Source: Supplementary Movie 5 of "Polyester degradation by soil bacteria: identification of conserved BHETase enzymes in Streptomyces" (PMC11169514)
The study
The authors ask whether Streptomyces can break down BHET, a small building block of the plastic PET, and what part LipA plays. They deleted lipA from Streptomyces coelicolor M145, then put back one of three natural lipA variants under a strong semi-constitutive promoter (pGAP).

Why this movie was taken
It is one of a set of six, covering BHET without bacteria, wild type, the lipA deletion, and the three expression strains S3, S5 and S7. This one shows S5: the lipA deletion expressing the S2lipA variant (from strain MBT2). Bacteria precultured for 48 h were added to rich liquid medium (TSBS) with 0.25 mM BHET in a clear-bottomed well and spun down. Single-panel bright-field imaging, no fluorescent marker, 40x, 30 °C. The diamond-shaped objects are BHET particles; Streptomyces is a filamentous bacterium. One picture every 15 min; the printed clock (h:min:s) runs from 0:00:00 to 68:45:00, although the methods say 60 h. Scale bar 10 µm.

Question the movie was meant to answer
How do the bacteria and the BHET particles each look over time, and does either change, and when?

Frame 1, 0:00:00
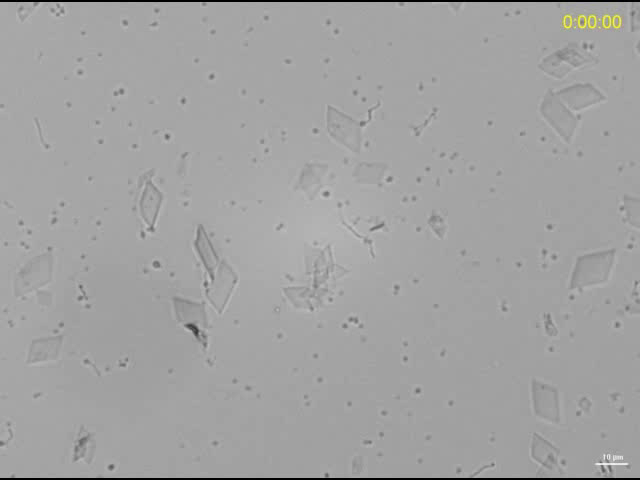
Two partners share this well: S. coelicolor, a bacterium that grows as branching hyphae by extending their tips, and crystals of BHET. LipA links them. The hyphae export the enzyme, so it can work at a distance, cutting BHET's ester bonds, presumably to MHET and ethylene glycol and perhaps on to terephthalate. It may attack the crystal surface or hydrolyse dissolved BHET, which would draw more out of the solid. This strain lacks its own lipA and makes the S2lipA variant from pGAP, so expression should not depend on sensing BHET. Rich TSBS can also feed growth without BHET, so growth alone would not show degradation. Crystal loss would be more telling, although plain dissolution must be excluded with the no-bacteria movie and lipA-independent loss with the deletion movie.

At the start, the bacterial biomass is sparse: a few short hyphae, some bent or branched, lie between the crystals, and one touches a crystal's corner. The many round bodies 1–2 µm across are probably ungerminated spores, though bright field cannot confirm that. The BHET is still solid, in flat rhombic plates, most of them roughly 13–18 µm along the long diagonal, single or stacked. Most keep straight edges and sharp corners, with no clear erosion, even where dark material, possibly a hyphal clump, adheres to one.

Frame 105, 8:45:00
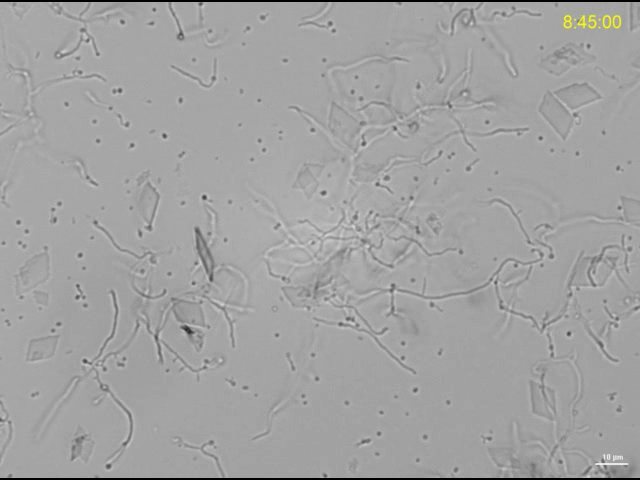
The bacteria have moved into rapid mycelial growth, while most of the BHET remains solid. Growth is under way from the start and speeds up: one hypha at lower left, growing from a round body, lengthens from about 6 to 19 µm in the first 3 h and has side branches by 2 h, its tip advancing 3–5 µm per hour and then about 8 µm per hour by 5 h. Later the hyphae branch repeatedly, and because each branch adds a growing tip, biomass rises ever faster. The fastest long hypha advances roughly 10 µm per hour. In *Streptomyces*, tip growth depends on DivIVA directing wall synthesis at the apex, and TSBS alone could fuel it. A few round bodies put out filaments, which supports the spore reading, but most stay round, so they may be dormant, dead or something else.

Hyphae now cross several crystals, probably meeting them by chance. Between 7:45 and 8:45 one plate beside growing hyphae turns on edge, probably pushed, and its partner's outline becomes faint, which displacement could explain as well as loss. Plates away from the mycelium keep their size and corners. Any S2lipA secreted so far has therefore not visibly depleted the solid BHET, though hydrolysis of dissolved BHET would not show here.

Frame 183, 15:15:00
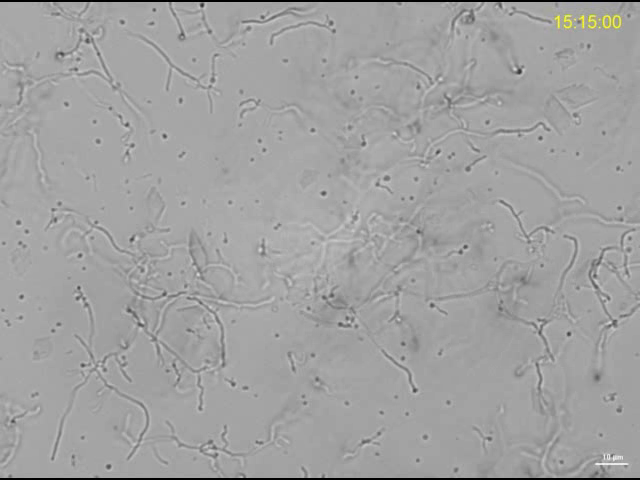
The BHET is now leaving the solid phase across the well, the first clear change in the substrate. Most crystals still hold their outlines at 10 h, weaken slightly by 11 h, and grow plainly fainter and smaller from about 12 h. By 15:15 the plate enclosed by hyphae and one near the lower edge are no longer recognisable, and others are faint remnants. Nearby cells stay sharp, so focus alone cannot explain this. The plate that had turned on edge lies flat again by about 9:15 and its partner's outline returns, so that change was displacement; both then fade too.

Plates with little mycelium beside them also thin, so contact seems unnecessary. That fits S2lipA accumulating in the medium and hydrolysing dissolved BHET, so the solid dissolves to replace it. In the bacteria-free well of this study plates keep their outlines throughout, so medium alone does not dissolve them; in the lipA-deletion well most are still sharp at 14 h.

Meanwhile growth in this plane slows: one long tip drops from about 8 µm per hour near 8 h to 3 between 9 and 10 h and about 1 by 11–12 h, so crystal loss begins as tip growth is failing. Nutrient or oxygen limitation is possible. Between 12:45 and 13:00 that hypha abruptly changes: its tip draws back about 3 µm and its upper half becomes a thin, pale thread while the lower half stays dark. Sudden turgor loss in some compartments would do this, though tilting could too.

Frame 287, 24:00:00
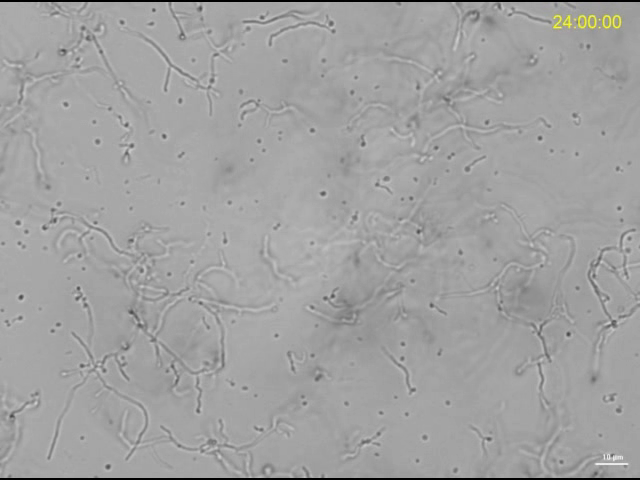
The last recognisable BHET crystals in view have now dissolved, while the hyphae in focus hardly grow. The plates near the upper-right hyphae and the narrow one among the left-hand hyphae are faint by 16:45; the upper-right pair erodes inward to scraps by 18:15, and nothing clear remains by about 19:15. Neighbouring cells stay in focus, and no crystals reappear through 24:00. Visible solid loss thus runs from about 11 h to 19 h. S2lipA already in the medium could keep hydrolysing dissolved BHET without new growth. The bacteria-free well keeps its plates, so the bacteria cause this loss. The lipA-deletion well still holds many plates at about 20 h and loses them by about 26–28 h, so S2lipA may hasten a loss that does not strictly require lipA.

Most hyphae in the focal plane keep their length, so the slowdown has become near arrest here, with no visible growth burst from released products. Above them, however, blurred dark patches deepen over the centre and right, absent from the bacteria-free well, so overlying mycelium is probably still thickening or settling. Some filaments shift or leave focus, and others appear between 18:00 and 19:45, probably through bending or settling. Most hyphae persist without obvious widespread lysis, though bright field cannot show whether they are metabolically active.

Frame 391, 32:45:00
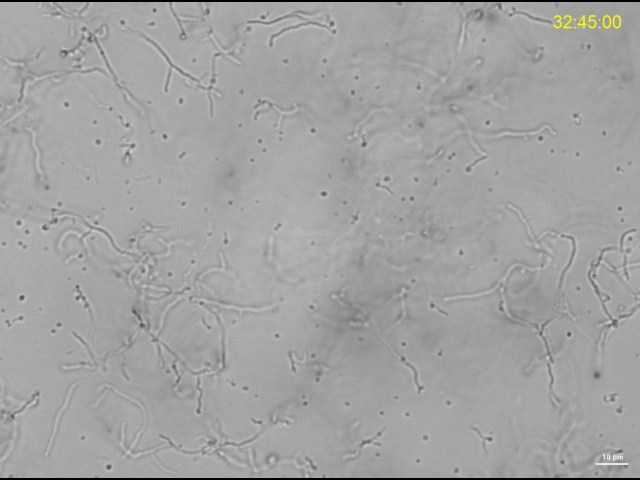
The hyphae in focus stay in near growth arrest and the BHET stays out of the solid phase. Most hyphae end at the same length and no crystals reappear over almost nine hours, so the dissolved material has not come back out of solution in view. The blurred shadow over the centre keeps darkening, so mycelium above this plane is probably still thickening or settling there; arrest cannot be claimed for the whole well.

The mycelium does rearrange locally. Between 26:45 and 28:15 the central hyphae shift and several fade, and between 29:45 and 31:15 the branched hypha at lower left does the same. Neighbouring round bodies stay sharp, so these filaments probably bend or lift, perhaps pulled by mycelium above the focal plane.

The small hypha below the central clump, half pale since about 13:00, moves with them between about 27:00 and 28:00, and its thin upper thread, out of view at 24:00, comes back into focus still joined to the thick lower half. A thread that stays thin when it is in focus favours emptied compartments over tilt alone. Dying, membrane-damaged filaments are known in this species on agar, most abundant near 30 h (PMC6087738), but here death is a guess. Widespread lysis is still not evident.

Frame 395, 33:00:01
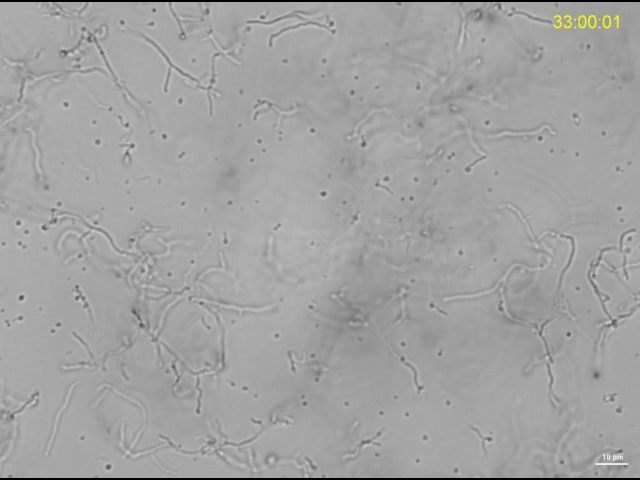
The system did not visibly change over these 15 minutes: the hyphae in focus keep the same tips and branches, and no BHET crystal reappears. The interval is short but still informative about growth. At the earlier rate of roughly 10 µm per hour, a fast tip would have advanced about 2.5 µm, a quarter of the scale bar, yet the long hyphae at the centre and right show no such extension. This supports near arrest of tip growth in this plane, though not a loss of metabolism, since resting hyphae could still respire or secrete S2lipA.

The filaments that shifted earlier now hold still, so the rearrangements seem to come in episodes, as expected if strain in the mycelium is released now and then. Blurred material over the centre is probably mycelium above the focal plane, where growth cannot be judged.

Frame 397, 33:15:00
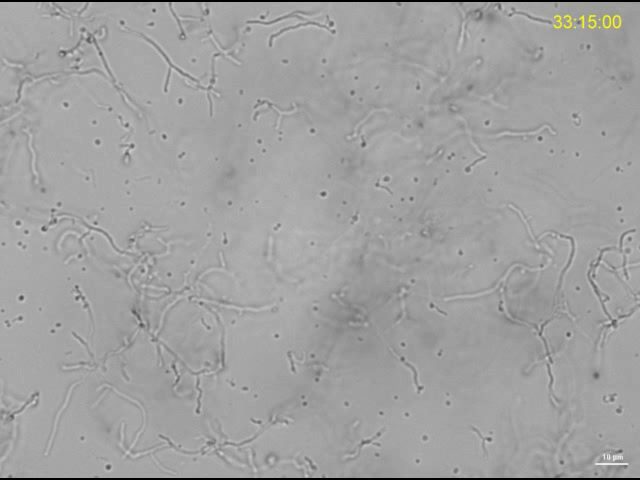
The mycelium remains in near growth arrest, and no BHET crystals reappear. The one change is a small mechanical shift at the upper left. The upright hypha near the edge swings, its lower end moving roughly 1–1.5 µm, and the branched hypha above it shifts slightly less. Neither is measurably longer, so this is displacement rather than tip growth. Most nearby round bodies and the hyphae farther right stay put, which rules out stage drift.

The round body at the lower end of the upright hypha moves with it, so the two are probably attached. It could be the spore from which the hypha grew, or a particle stuck to it. The hyphae that moved probably share a loose or lifted clump, tugged by mycelium outside the focal plane or by slight fluid motion. Hyphae elsewhere hold their positions, so this small movement is local and says nothing about S2lipA activity.

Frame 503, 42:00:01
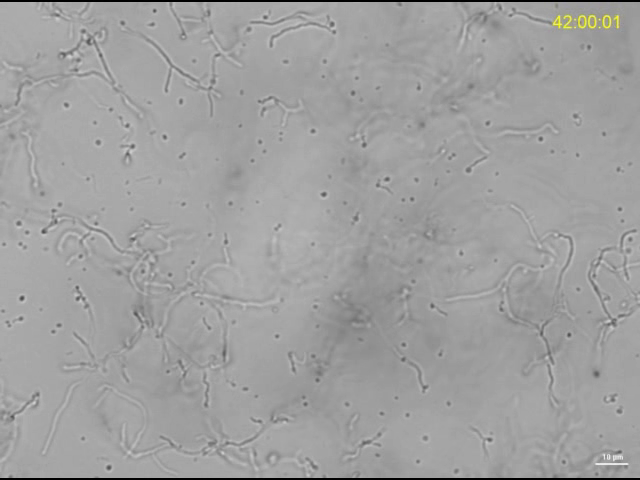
The hyphae in focus stay in near growth arrest, and the BHET remains out of the solid phase. At the earlier rate of about 10 µm per hour, a fast tip would have added nearly 90 µm over these nine hours, yet the long hypha at right ends where it did. No crystals return, and no late growth suggests that BHET products are supporting more biomass in this plane. The shadow over the centre still deepens and spreads, so overlying mycelium, out of focus, probably goes on thickening or settling.

What changes is position. The lower arc of the left-central clump fades while its hanging branch moves roughly 2–3 µm, and a small branched hypha above shifts by a similar amount, mostly in steps before 41:15. Curved hyphae at upper centre also fade, but nearby round bodies stay sharp, so these filaments probably bend or lift rather than lyse.

The pale thread on the small hypha below centre persists, now about 29 h after it thinned. That fits an emptied compartment, but a stable tilt would look much the same. Most other hyphae keep their outlines, so widespread lysis is still not evident.

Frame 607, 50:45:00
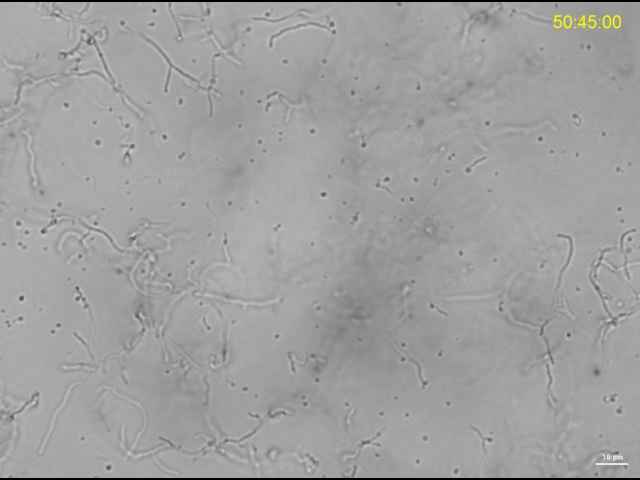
The hyphae in focus remain in near growth arrest with no crystals returning, but more of them leave the focal plane. In a single step between 44:15 and 44:30 the right-hand network loses its upper arm and the curved link to its long horizontal hypha from view, while filaments at upper centre fade over the same hours. The horizontal hypha then grows fainter gradually, with its free tip in the same place.

Loss of several connected filaments within one 15 min interval suggests one mechanical event, probably a pull from overlying mycelium, whose shadow keeps deepening. Local lysis would be expected to leave pale walls in place, but bright field cannot exclude it. Round bodies beside these filaments stay sharp, so a general focus change is unlikely.

The small branched hypha at upper centre drifts by about 1.5–2 µm without lengthening, nearly all of it before about 47:00, and then holds still. Less hyphal length in focus is therefore not evidence of biomass loss, and these movements say nothing about S2lipA activity.

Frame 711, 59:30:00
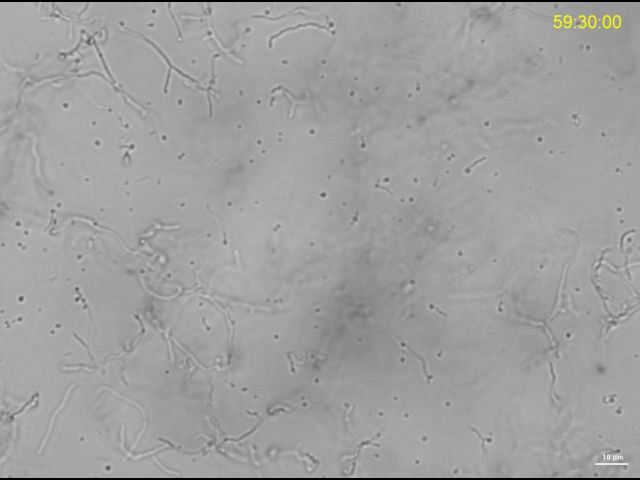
The hyphae in focus still rearrange without net growth, and no BHET crystals reappear. Two displacements stand out. Between 51:00 and 52:15 the small branched hypha at upper centre jumps about 2 µm, and between 51:45 and 52:15 the left-central clump moves: its closed loop opens into a hook, and curved branches at its upper and lower sides come into focus. Their near coincidence suggests a shared pull. A short hypha that had seemed joined to a round body ends up roughly 3 µm from it, so the two probably only overlapped. The clump then changes little until 57:45–59:30, when the right-hand network shifts and its upright hypha fades, as do filaments at the left.

Filaments that sharpen while others fade fit bending or tilting better than lysis, which supports the earlier reading. Round bodies nearby stay largely sharp, so the cause is probably a pull from overlying mycelium, whose shadow deepens further, or slight fluid motion. The clump's long horizontal hypha shifts and fades without clear extension. Growth arrest in this plane therefore continues, roughly 40 h after the last crystals vanished, though bright field cannot show viability or remaining S2lipA activity.

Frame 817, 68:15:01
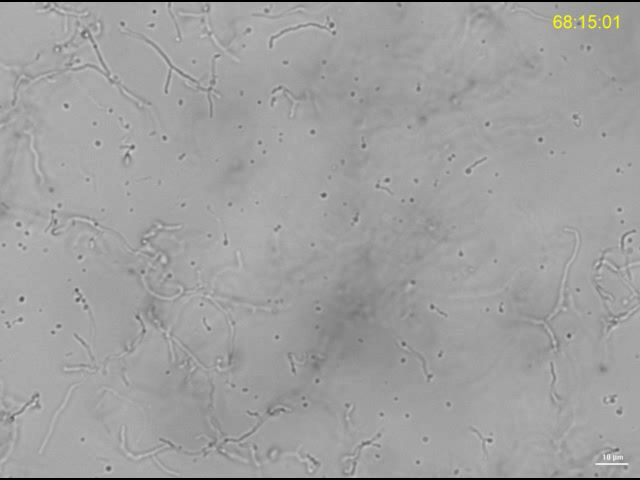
The hyphae in focus remain in near growth arrest as the recording nears its end, and no BHET crystals reappear. The clearest change supports bending over lysis: the upright hypha of the right-hand network, faded at 59:30, becomes sharp again mainly after 64:00, with its hooked tip in almost the same place. It had therefore tilted out of focus rather than emptied or broken down, and its return is not regrowth. The curved hypha at lower left fades late in the interval, while the long branched hypha at upper left shifts by about 2–3 µm, mostly before 62:00, without clear lengthening. Round bodies nearby hold still, so these are again local movements of a loosely anchored mycelium.

The left-central clump and its long horizontal hypha barely change, and most round bodies still show no outgrowth. The central shadow now hardly deepens, so the overlying mycelium may have stopped thickening too. Nearly 50 h after the last crystals vanished, the dissolved BHET or its products have supported no visible new growth in this plane. The intact plates in the bacteria-free well tie the loss of solid BHET to the bacteria, but how much S2lipA cleaved needs chemistry, since the lipA-deletion well also loses its crystals, later.

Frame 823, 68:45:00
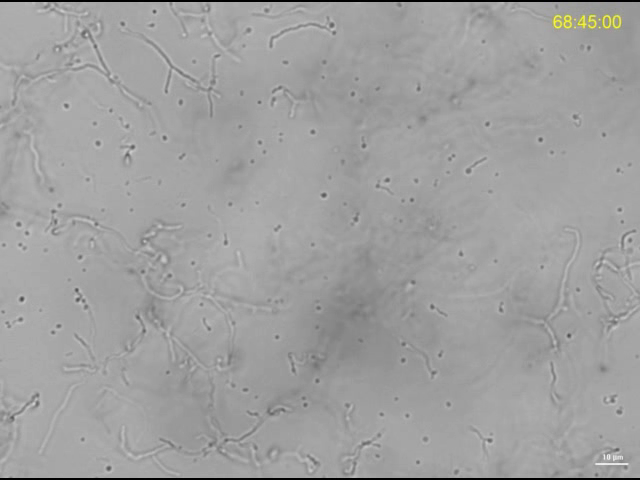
The hyphae in focus end the recording in near growth arrest with no BHET crystals back in view. The only clear changes are two small displacements, both complete by 68:30. The short hypha right of centre, the thick half of the one with a pale thread, swings its lower end about 1.5–2 µm, while the round body at its upper end and those beside it stay put. At 24:00 this hypha lay clear of that body, so the body merely overlaps it or caught it later and is not the spore it grew from. At the top left, the free end of a hanging hypha shifts by roughly 1.5 µm. Neither hypha clearly lengthens, and the main networks hold still, so local tugging or fluid motion is more likely than tip growth.

Overall, the S5 well shows tip growth slowing from about 9–11 h, crystal loss from about 11 h to 19 h, then nearly 50 h of persistent hyphae with little growth in this plane while overlying mycelium probably thickened until about 60 h. Plates in the bacteria-free well never dissolve, and those in the lipA-deletion well last about 8 h longer. This timing fits secreted S2lipA drawing down BHET without contact or new growth, but does not prove cleavage.

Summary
*S. coelicolor* grows by extending and branching hyphal tips, and this strain lacks its own *lipA* but makes secreted S2lipA from pGAP. The enzyme could reach BHET without contact: hydrolysing dissolved BHET would draw more out of the crystals, although surface attack is also possible. At 0:00 a few short hyphae lay among sharp-edged BHET plates. Growth accelerated from the start, one tip rising from 3–4 µm per hour to about 8, the fastest reaching roughly 10, probably fuelled by TSBS. Most plates kept their outlines at 10 h. Long hyphae slowed from about 9–11 h, and crystals thinned from about 11–12 h, including those with little mycelium nearby. No recognisable crystals remained by about 19 h, and none returned by 68:45. For the last two days hyphae in focus persisted with little growth, bending, shifting or leaving the plane, while a blurred shadow deepened until about 60 h, probably overlying mycelium that thickened or settled. Secreted enzyme acting on dissolved BHET fits this sequence, but enzyme activity was never visible here.

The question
The movie answers the question clearly for appearance and timing, within this field and focal plane. The bacteria go from sparse short hyphae (0:00) to a branched mycelium (24:00), which then mostly rearranges (33:15, 50:45, 68:45). The BHET plates are intact at 0:00, still mostly solid at 8:45, fading by 15:15 and absent at 24:00. They shrink and fade in place, while nearby cells stay in focus. The sister movies narrow the cause. Without bacteria the plates keep their outlines to 68:45, so plain dissolution is not the explanation. With *lipA* deleted they are also lost, but only by about 26–28 h, so other bacterial activities can remove them and S2lipA probably speeds this up. That mycelium also grew more slowly in its field, which could explain part of the delay. One field per strain and no chemistry leave ester cleavage by S2lipA likely but unproven.

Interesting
1. Crystal loss sets in just as tip growth slows, and distant plates thin too. Enzyme may accumulate until hydrolysis outpaces resupply from the solid. The timing is fairly certain for this plane, the cause is not, and growth above it probably continued. Test: time-resolved HPLC of BHET, MHET and terephthalate, lipase assays, and cell-free supernatant from S5 and the deletion added to fresh crystals.

2. Most round bodies show no outgrowth in almost 69 h of rich medium. They may be dormant or dead spores left from the preculture inoculum, or not cells at all; the bacteria-free well lacks them, so they came with the inoculum. The lack of outgrowth is clear, their identity is not. Test: DNA and viability stains, and plating of sorted bodies.

3. Hyphae persist for two days after visible tip growth stops, and at least one faded hypha later returns to focus, so fading need not mean lysis. One small hypha, however, turned half pale and thread-like between 12:45 and 13:00 as its tip drew back about 3 µm, and stayed so: possibly sudden emptying of some compartments. Arrest in this plane is likely, local death is a guess. Test: z-stacks with membrane and live/dead dyes, plus adding fresh medium or oxygen to see whether tips restart.

